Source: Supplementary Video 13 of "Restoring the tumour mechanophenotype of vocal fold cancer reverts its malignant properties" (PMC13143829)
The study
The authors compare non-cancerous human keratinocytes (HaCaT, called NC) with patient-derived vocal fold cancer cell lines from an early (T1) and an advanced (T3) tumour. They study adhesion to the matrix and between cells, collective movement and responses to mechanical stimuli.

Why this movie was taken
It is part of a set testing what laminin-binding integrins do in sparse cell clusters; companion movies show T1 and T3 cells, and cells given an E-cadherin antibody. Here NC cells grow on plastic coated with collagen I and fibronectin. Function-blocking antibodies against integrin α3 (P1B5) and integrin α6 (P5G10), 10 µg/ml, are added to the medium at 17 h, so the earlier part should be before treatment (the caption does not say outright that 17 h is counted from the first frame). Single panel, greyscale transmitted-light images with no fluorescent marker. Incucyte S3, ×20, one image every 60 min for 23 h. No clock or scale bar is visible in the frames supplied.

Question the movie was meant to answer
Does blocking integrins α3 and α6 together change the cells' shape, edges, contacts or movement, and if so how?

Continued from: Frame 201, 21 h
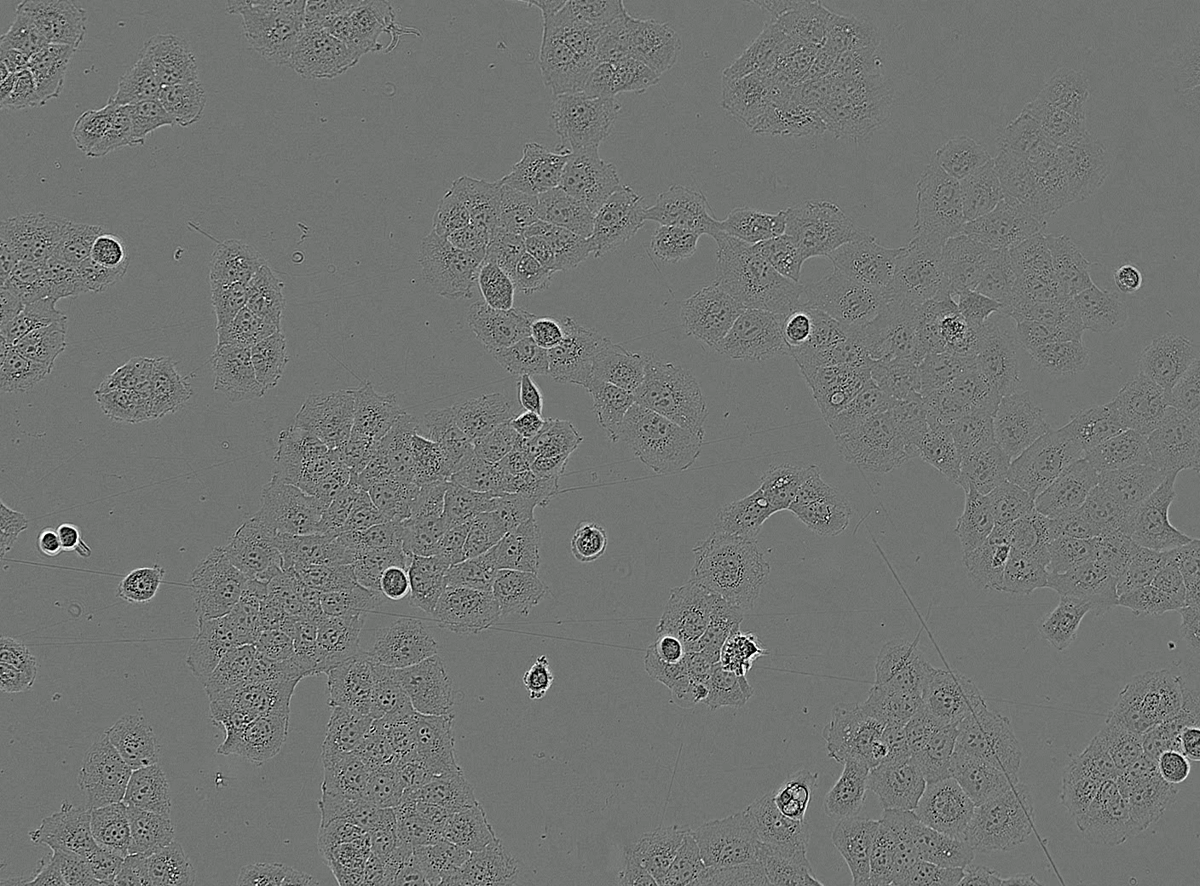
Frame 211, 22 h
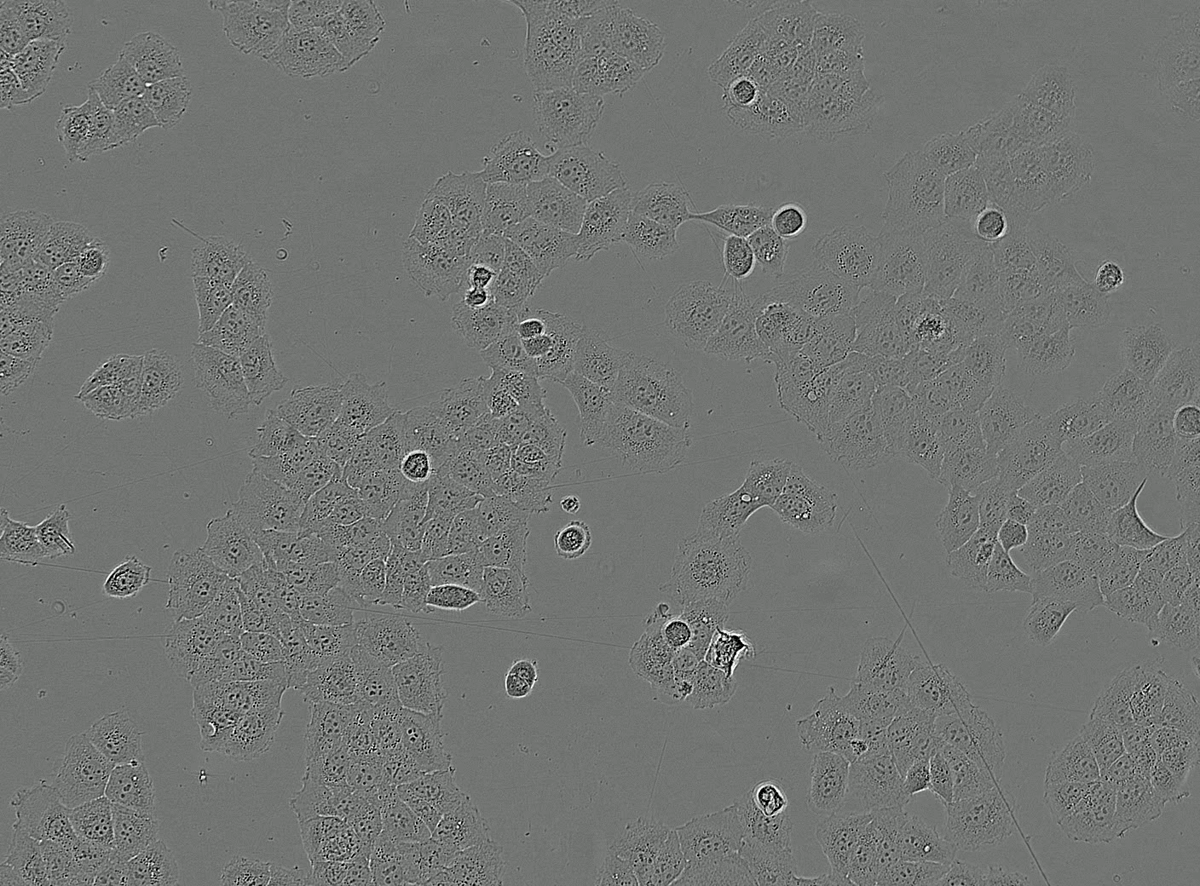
The keratinocytes keep rebuilding matrix grip and contacts five hours after the expected antibody addition, with division now setting where groups join or part. The two compact bodies in the gap above the left-central island have flattened into cells sharing a bright border, reconnecting it to the group above. In that upper group, two rounded cells have each become a compact pair, and the island's sphere is replaced by thin cells with sharp borders. Daughters thus still re-spread within about an hour, as before treatment, so full α3/α6 function seems dispensable or blockade is incomplete.

Conversely, two cells bridging toward the right-hand crowd have rounded, probably for mitosis, and that link opens; one keeps fine threads, probably retraction fibres.

The irregular isolated body below the island is smoother and now looks two-part, weakening my suggestion at 21 h that it was dying. The blebbing body in the lower-central cluster remains ragged and angular without evident daughters, which favours death or injury over division.

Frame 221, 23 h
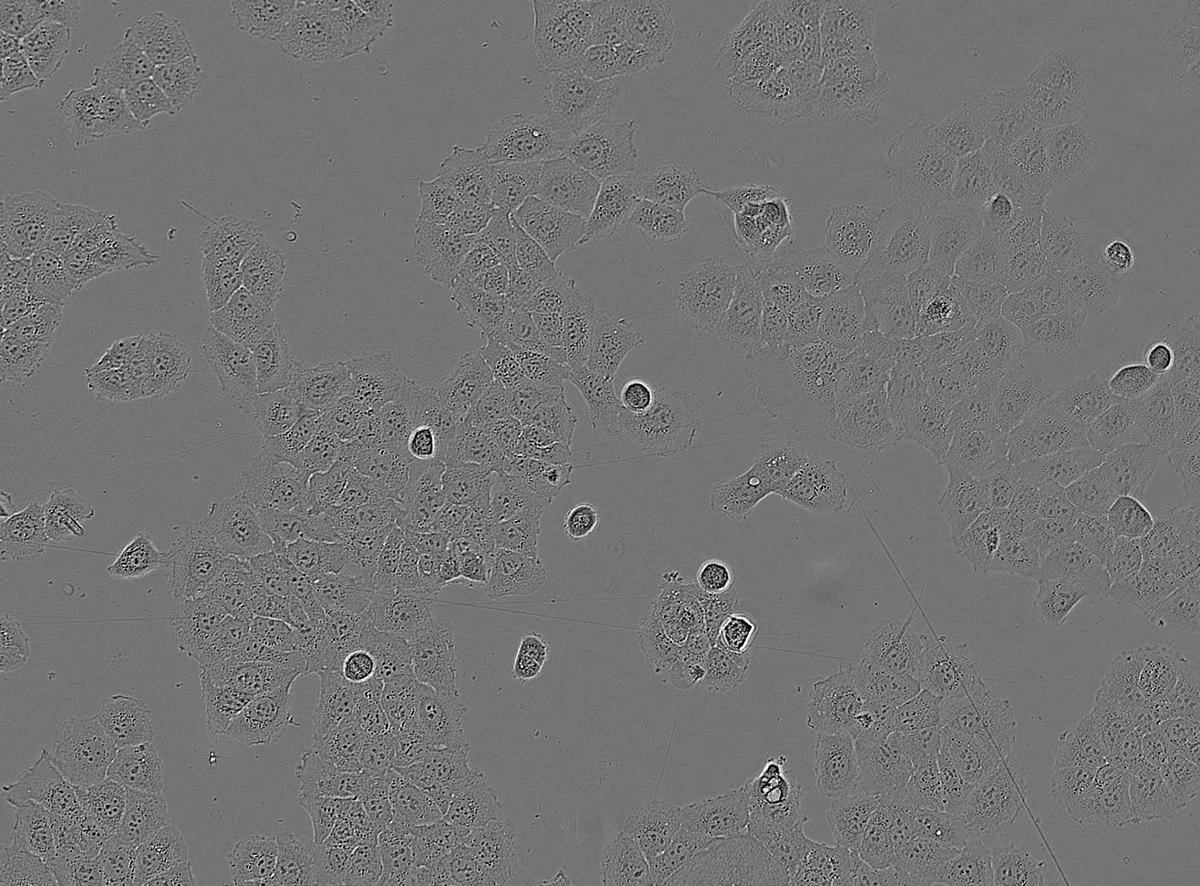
The keratinocytes end the movie spread, cohesive and dividing, about six hours after the expected antibody addition. In the group above the left-central island, both compact pairs are now thin cells fitted among neighbours, and the island's bright-edged spindle is replaced by small adjoining cells, probably daughters. Matrix grip and junctions therefore still recover within about an hour. The two rounded cells near the right-hand crowd become a cluster of compact cells, supporting mitosis, although that link stays open.

Meanwhile, the broad disc joining the three-cell arch to the lower-central cluster rounds, probably for mitosis, and parts them. One of the paired flat cells beside the island also rounds against its spread partner.

The ragged lower-central body is now compact and smoother-edged, so my 22 h leaning toward death is less secure.

Overall, most cells lack the lasting retraction expected of strong α3/α6 dependence: cell-covered area is back to about 67% of the field, though shared among smaller, more crowded cells, and the isolated cell below the island never re-spread. Compensation by collagen and fibronectin receptors is plausible, as is incomplete blockade. Handling alone is a weaker explanation for the collapse, but excluding it needs an isotype-antibody control in sparse cells.

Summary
Keratinocyte islands balance spreading on matrix against tension carried through cell-cell junctions, and division repeatedly resets both. At 0–6 h, mostly broad, lamella-bearing cells formed loose pairs and islands, exchanging contacts with little net travel. From about 6 to 16 h many cells rounded and divided. Most daughters that could be followed flattened within 1–2 h, often beside a sharp shared border, and growth began filling the islands. By 17 h the sheets had abruptly withdrawn their wide lamellae into compact islands and cords with concave edges, while neighbours stayed joined; cell-covered area fell from about 69% to 58% of the field. Isolated cells rounded too, so matrix grip probably weakened and junctional tension then pulled sheet margins inward. Retraction stopped by 18 h. By 21 h ragged lamellae and island fusion had returned, and division continued to 23 h, when cells covered about 67%. Recovery was partial: cells ended more crowded than before the collapse, although proliferation also explains this, and one isolated cell never re-spread. Integrins, cadherins and actomyosin are inferred, not labelled.

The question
Partly. Between 16 and 17 h lamellae are lost widely and islands compact, while most contacts persist. The 18–23 h frames show renewed edge protrusion, respreading daughters and merging groups, but not full return to the earlier broad shapes. There is no mass detachment or scattering. I cannot say that speed or directed migration changed, because cells were not tracked systematically. The 17 h image is probably the first after a medium change, so the timing fits α3/α6 blockade, with collagen and fibronectin receptors probably sustaining attachment. Companion NC cells given an E-cadherin antibody stay broad at the same step, whereas T3 sheets given α3/α6 antibodies also contract, which argues against handling alone. That comparison is imperfect, because cadherin blockade could itself prevent compaction, and the companion IgG movie is a confluent monolayer. A matched isotype-antibody control in sparse cells is needed.

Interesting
The collapse resembles dewetting: the islands contracted together without breaking most junctions, then partly recovered. This could mean matrix grip fell below junctional tension before compensation; rounding of cells without neighbours points to grip rather than junctions as the first thing to change. The retraction is certain, the mechanism speculative. Minute-scale imaging around addition, with isotype antibody, myosin inhibition and traction force measurements, would test it.

Division remodels the islands. Rounding opens some links, and spreading daughters fill gaps or join groups. I am confident of this locally, but less sure that it matters more than migration. Nuclear tracking with and without division arrest would separate them, and would show whether the 9–15 h burst reflects partial synchrony after plating.

Some cells carry large vacuoles for hours, and some give way to clusters of round bodies. At least one vacuolated cell rounded at 12 h and became two vacuole-bearing cells by 13 h, so the vacuoles do not prevent division. Their identity is not clear: cell-in-cell uptake, macropinocytic vacuoles or, in other cells, failed cytokinesis are possible. Mixed-colour cells with membrane and nuclear labels, imaged in three dimensions, would distinguish these possibilities.

